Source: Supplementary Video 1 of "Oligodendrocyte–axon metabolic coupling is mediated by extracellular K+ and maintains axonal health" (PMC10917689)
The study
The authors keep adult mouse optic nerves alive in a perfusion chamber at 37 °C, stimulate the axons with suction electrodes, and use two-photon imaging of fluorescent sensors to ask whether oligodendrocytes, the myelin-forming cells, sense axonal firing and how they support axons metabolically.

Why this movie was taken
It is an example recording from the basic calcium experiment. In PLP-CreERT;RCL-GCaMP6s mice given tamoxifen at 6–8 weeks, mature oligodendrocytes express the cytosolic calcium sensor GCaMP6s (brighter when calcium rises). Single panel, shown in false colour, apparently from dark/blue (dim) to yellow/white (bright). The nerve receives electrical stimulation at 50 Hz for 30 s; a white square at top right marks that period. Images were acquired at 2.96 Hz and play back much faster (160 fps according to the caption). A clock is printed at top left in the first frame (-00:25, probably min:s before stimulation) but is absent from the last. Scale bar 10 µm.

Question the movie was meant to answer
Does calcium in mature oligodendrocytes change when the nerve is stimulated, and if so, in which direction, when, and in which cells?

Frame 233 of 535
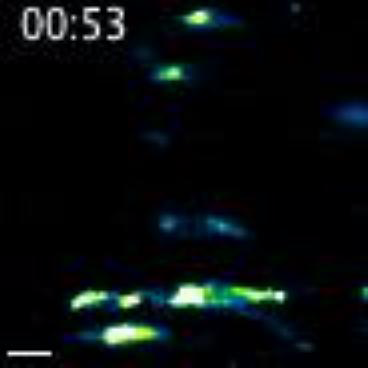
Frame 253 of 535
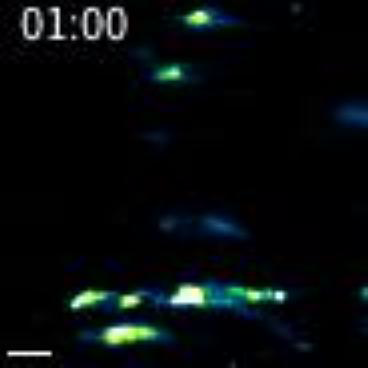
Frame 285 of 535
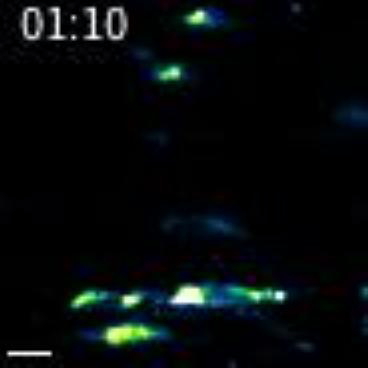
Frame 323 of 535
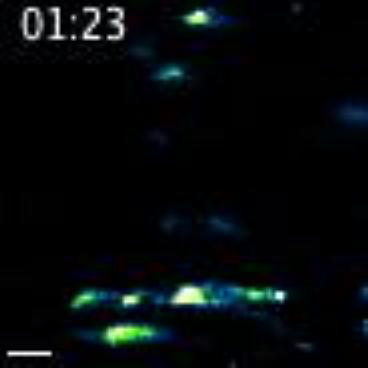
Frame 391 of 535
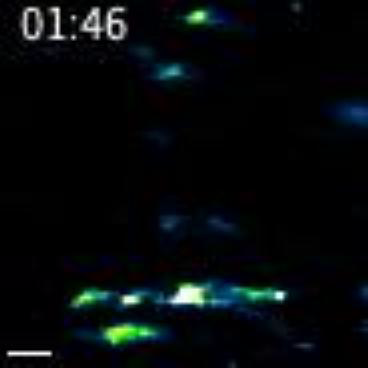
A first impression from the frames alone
Oligodendrocyte calcium signal falls below rest after the train, with a different trough time in each cell. Seen: after the rise, GCaMP6s signal passes below its own resting level in most cells. The edge cell is lowest at about 68 s. The second soma drops mainly at 74–80 s and stays low. The large soma is lowest only at about 113–124 s and then largely recovers by 150 s. A single bleaching curve would not produce such scattered troughs or the large soma's return. Inference: each cell may carry its own lasting change in extrusion, sodium–calcium exchange or resting entry after firing. Cytosolic acidification dimming the sensor, or slow tissue movement, could also contribute. The background asks about the response to stimulation and does not predict a long undershoot with cell-specific timing.

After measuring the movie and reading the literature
Oligodendrocyte calcium dips below rest after nerve firing
After half a minute of fast nerve firing, the calcium signal in all seven myelin-forming-cell objects measured rises and then sinks below its starting level for more than a minute and a half; the authors already report this dip, and whether each cell truly has its own low-point time cannot be settled from one recording.

What could not be tested: whether a cell repeats its timing in a second train, and what causes the dip. There is one oligodendrocyte movie with one train and no reference colour.

What is seen: oligodendrocyte calcium signal rises during the 30-s train and then sinks below its own starting level in 7 of 7 objects, by 26-58% in displayed brightness, staying there for 97-109 of the 123 s analysed. They cross baseline nearly together, at 46-58 s. Saturation and in-plane drift do not explain this.

It is not new. The source text names 'a transient undershoot after stimulation' and cites this movie. Its 50 Hz mean is lowest near 81 s (read from the figure); the movie's median trace bottoms at 90 s. Under tetrodotoxin the mean does not dip; without external calcium only a very small offset remains. The reader's proposed refutation, equal dimming under tetrodotoxin, did not occur. That published control matters, because in this movie 5 of 7 objects were already dimming before the train; only the edge cell and large soma dip from a non-falling baseline.

Does each cell have its own trough time? The reader's three named times hold roughly: edge cell 71 s, second soma 84 s, large soma 122 s. Scatter across 7 objects (SD 20 s) exceeds one shared waveform with pre-stimulus-like noise (12-13 s, P about 0.01), and drift correction does not reduce it. But the lowest point is fragile. Floors last up to 70-78 s, two of seven objects change trough time with region or smoothing, and parts of one structure differ by 19-29 s. Dip centroids agree within 8 s, a measure biased toward agreement. The large soma recovers unevenly, upper right to 1.40 and lower left to 0.47 of baseline, so local calcium or a focus change is possible. Cell-specific timing is therefore open, about one in four to one in five.

Mechanism is inferred. In mouse optic nerve, extracellular potassium falls below rest after trains and mirrors an overshoot of the compound action potential; the source shows the same overshoot. Low potassium could hyperpolarise oligodendrocytes and cut calcium entry. NCX blockers leave the mean dip largely intact, against NCX alone. Sensor acidification is untested.

Verdict: observation confirmed; the dip is in the source paper; per-cell timing is unreported in what I read but unproven. Repeating trains on the same cells, with a reference colour, would decide it.

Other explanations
1. Cell-intrinsic differences in extrusion, exchange or resting entry (the reader's idea): supported by scatter beyond the null and unchanged after drift correction; opposed by equal scatter within structures and 7 of 7 dip centroids within 8 s (biased measure). About 25%; untested without repeats.
2. Bleaching or pre-existing decline alone: not excluded by slope in 5 of 7 objects of this movie, but 3 of 7 return near baseline, the edge cell and large soma had no prior fall, and published TTX means do not fall. About 4% as sole cause; a contributor in the second soma, faint profile and pair is possible.
3. In-plane drift: tested and rejected; traces and trough times unchanged. Focus change or swelling: object patterns stay correlated with pre-stimulus at r >= 0.93, but the large soma's uneven recovery leaves it possible there. About 3% as sole cause of the dip.
4. Acid dimming of GCaMP6s: no pH measurement seen; near-absence in zero calcium with preserved CAP argues against, not decisively. About 10%.
5. Display clipping: dim objects sit on near-zero displayed background, so depths exceed the published mean of roughly 15% (read). Affects size, not presence.

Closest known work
PMC10917689 (source, opened): same undershoot, same movie; only averages. Left as new: the spread of single-cell trough and recovery times, not established here.
PMC9937793 (opened): mouse optic nerve; extracellular K+ falls below baseline after trains, mirrored by CAP overshoot. Same post-train undershoot logic; no oligodendrocyte calcium.
PMC11151195 (opened by keyword): heterogeneous spontaneous calcium events among oligodendrocyte processes; developing spinal cord culture, no post-train dip in passages read.
PMC6205974 (opened by keyword): earlier optic-nerve sensor method; no match for undershoot.
PMC5903864 (abstract only): oligodendrocyte Kir4.1 controls K+ clearance and axon recovery; no calcium undershoot in the abstract.

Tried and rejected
Repeated/spliced frames: none. Saturation as cause: rejected. In-plane drift as cause of dip or timing scatter: I first favoured drift as a contributor to timing; object-wise correction changed nothing, so that is withdrawn except for a possible focus/shape change in the large soma. Whole-field registration (about 0.5 px) is anchored by static compression blocks, so object shifts (mostly about 1 px) were used. Pure noise around one waveform: rejected at P about 0.01, but the 25-s pre-stimulus period is short and the null has no post-stimulus transients. Bleaching: rejected as main cause through published TTX data, not by this movie alone. True dF/F is not recoverable (unknown colour scale and black level). Checks stopped on script errors; missing parts rerun in a check.

